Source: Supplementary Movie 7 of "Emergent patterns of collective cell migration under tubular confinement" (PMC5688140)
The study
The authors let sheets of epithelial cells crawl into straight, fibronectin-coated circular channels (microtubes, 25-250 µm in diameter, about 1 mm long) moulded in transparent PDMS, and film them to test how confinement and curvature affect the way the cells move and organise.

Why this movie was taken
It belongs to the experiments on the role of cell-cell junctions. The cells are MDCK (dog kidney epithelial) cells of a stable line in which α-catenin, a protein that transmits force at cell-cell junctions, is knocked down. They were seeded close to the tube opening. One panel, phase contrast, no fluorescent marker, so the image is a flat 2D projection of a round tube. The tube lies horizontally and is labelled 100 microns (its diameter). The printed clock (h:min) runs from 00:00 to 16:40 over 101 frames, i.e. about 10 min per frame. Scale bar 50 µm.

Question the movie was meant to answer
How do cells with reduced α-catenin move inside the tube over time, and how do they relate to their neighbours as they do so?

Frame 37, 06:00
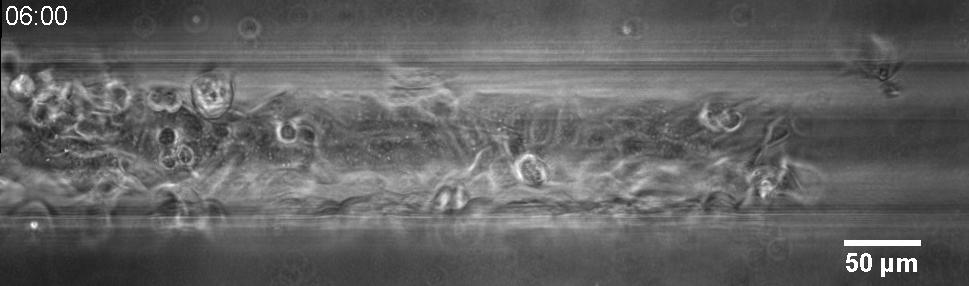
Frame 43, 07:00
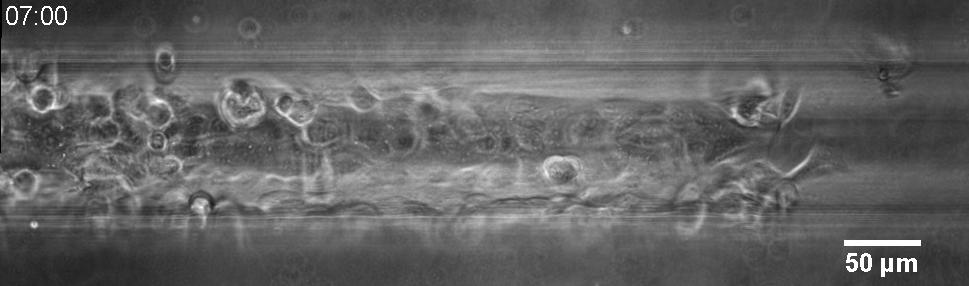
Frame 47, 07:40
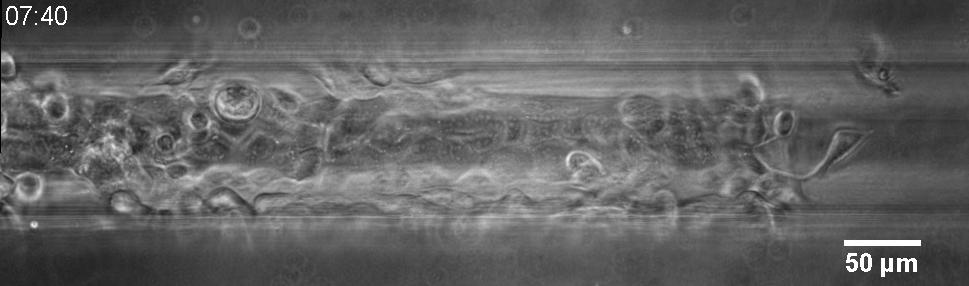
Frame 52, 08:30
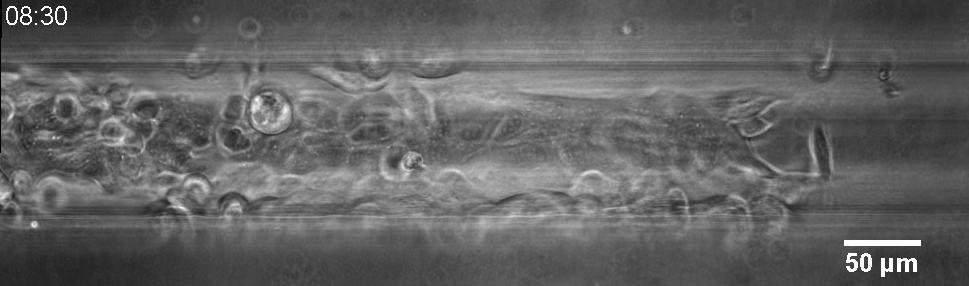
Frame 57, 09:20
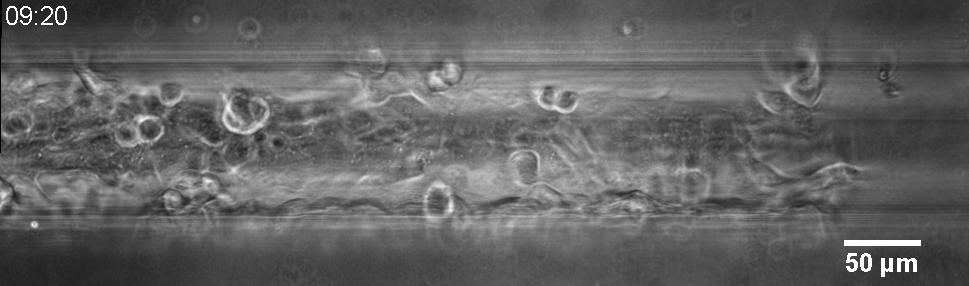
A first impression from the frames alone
Wall debris repeatedly coincides with stopping, anchoring and re-gathering of front cells. Seen: the detached cell stops beside the debris from about 05:40 and changes shape there for hours. A transverse arm reaches it at 11:50 and another process at 13:30. Processes splay toward it around 14:10, and cells lie against it at 16:40. The debris does not visibly move. Inference: it may be an adhesive or topographic trap that gives loosely coupled cells a competing anchor and pulls them sideways. Part of the transverse orientation and stalling credited to weak α-catenin coupling or curvature could then be local to this tube.

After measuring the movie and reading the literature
Front cells touch fixed debris but let go
In one tube, loosely connected kidney cells repeatedly reached a fixed speck by the wall, but each contact we could follow was given up again, and cells stalled, turned back and lay crosswise away from the speck too, so it explains little of their behaviour.

Two decisive tests cannot be run: there is no z-stack to show that cells and speck share a depth, and no debris-free knockdown tube. Two that could be run came out against the strong reading.

MDCK cells with reduced alpha-catenin hold on to each other poorly; at the front of this 100 um tube they break off, bridge across and rejoin. The first reader suggested that a speck by the upper wall stops and gathers them, and so contaminates what is credited to weak junctions.

The speck is real and fixed, to about 0.3 px against a remote static feature. Five coincidences with it are seen in projection: a loose cell at 05:20-07:40, an arm at 11:30-12:30, a process at about 13:20-14:20, a process again at 14:50-15:10, and cells over it at the end. All four that could be followed to an end were given up. I first took the third and fourth for one long hold; at 14:30-14:40 the process is clearly gone, and the measured length of contact depends on the threshold. Processes end at the speck in 6 of 18 frames, but at points just short of it in 13 and 15 of 18. So the ends are not specific to the speck, although the front itself stops near there and a real contact is not excluded.

Timing and place also argue against a trap. The one loose cell stopped advancing while 37-70 um away, kept moving 5-6 um along the axis every ten minutes beside the speck, then returned at about 0.48 um/min. The clearest front stall, 0.01-0.04 um/min from 09:50 to 13:40, was on the opposite side and began before the arm formed. Crosswise cells appear away from the speck at 07:50-08:50 and 12:50-13:40.

In a control tube of the same diameter, crosswise front cells also occur, and one particle is displaced by the arriving sheet, judged by eye.

The paper does not discuss debris in what was read. Its knockdown speed and correlation come from six samples per condition, with orientation shown for two tube sizes and flat substrate. The nearest paper opened treats cells leaving a strand in microchannels, without reattachment or debris.

What is seen: repeated, reversible meetings of cells and speck in one tube. Untested: contact, adhesion and cause. It is an ordinary event and a mild caution about this tube, with no sign that it governs the front.

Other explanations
(a) The speck is an adhesive or topographic trap causing much of the stalling and crosswise orientation: about 8%. For: 5 coincidences, re-extension to the same place at 90-92. Against: observation items 1-6. No deflection of the speck is neutral, as a bonded speck would not move.
(b) Overlap at other depths, or process tips lost against the wall line at y about 63-75: about 22%. For: the lone cell is blurred beside a sharp speck; a bright process at 71-74 runs just below it and beyond x 900; processes end about as often, or more, at sham points on the same row. Against: the processes at 86-87 and 90-91 are sharp up to the core.
(c) The speck lies outside the lumen, in or on the PDMS: not excluded, a version of (b).
(d) Decoding or drift artefact: unlikely; no duplicated frames, drift below 1 px.
The sham test has its own weakness: the front itself ends near x 870-880 on this row, so end points there are expected, and it cannot rule out a real contact.

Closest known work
Nearest opened: PMC12410839 (abstract and passages): microchannel experiments and a model of cells breaking off an invading strand; stronger cell-cell adhesion gives fewer, larger ruptures. Same: front cells dissociate under confinement. Differs: cancer cells, and simulations stop at first rupture, so reattachment is not analysed; no hit for debris.
PMC8167051 (passages opened): neutrophils deform around focal adhesions as physical obstacles and change direction. Same kind: a local feature redirects crawling cells. Differs: leukocytes, many events.
PMC6398478 (one passage and abstract): MDCK monolayers in alginate tubes detach under contractile stress; no local anchor.
PMC5688140 (source, passages opened): same movie, debris not treated.
PMC6162274 and PMC8918985: abstracts only.
Left as new: only the description of one speck in one tube touched several times and released. Eight title/abstract searches found nothing on debris anchoring in tubes, which is weak evidence of absence.

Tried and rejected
My earlier claim of a 110 min hold: rejected by checks. First drift box missed the core, replaced. Lower-left white dot tracking failed (low match). Front-zone transverse/axial score too noisy for a before/after test. Upper-lane front speed unstable with threshold and arm: it gives 0.20-0.28 um/min over frames 60-83, which if taken at face value also speaks against stalling on the speck's side, but I do not rely on it. Movie 2 particle tracker jumped after frame 13. A second loose cell near x 930-960 was not counted as passing the speck, since it first shows at the right edge.

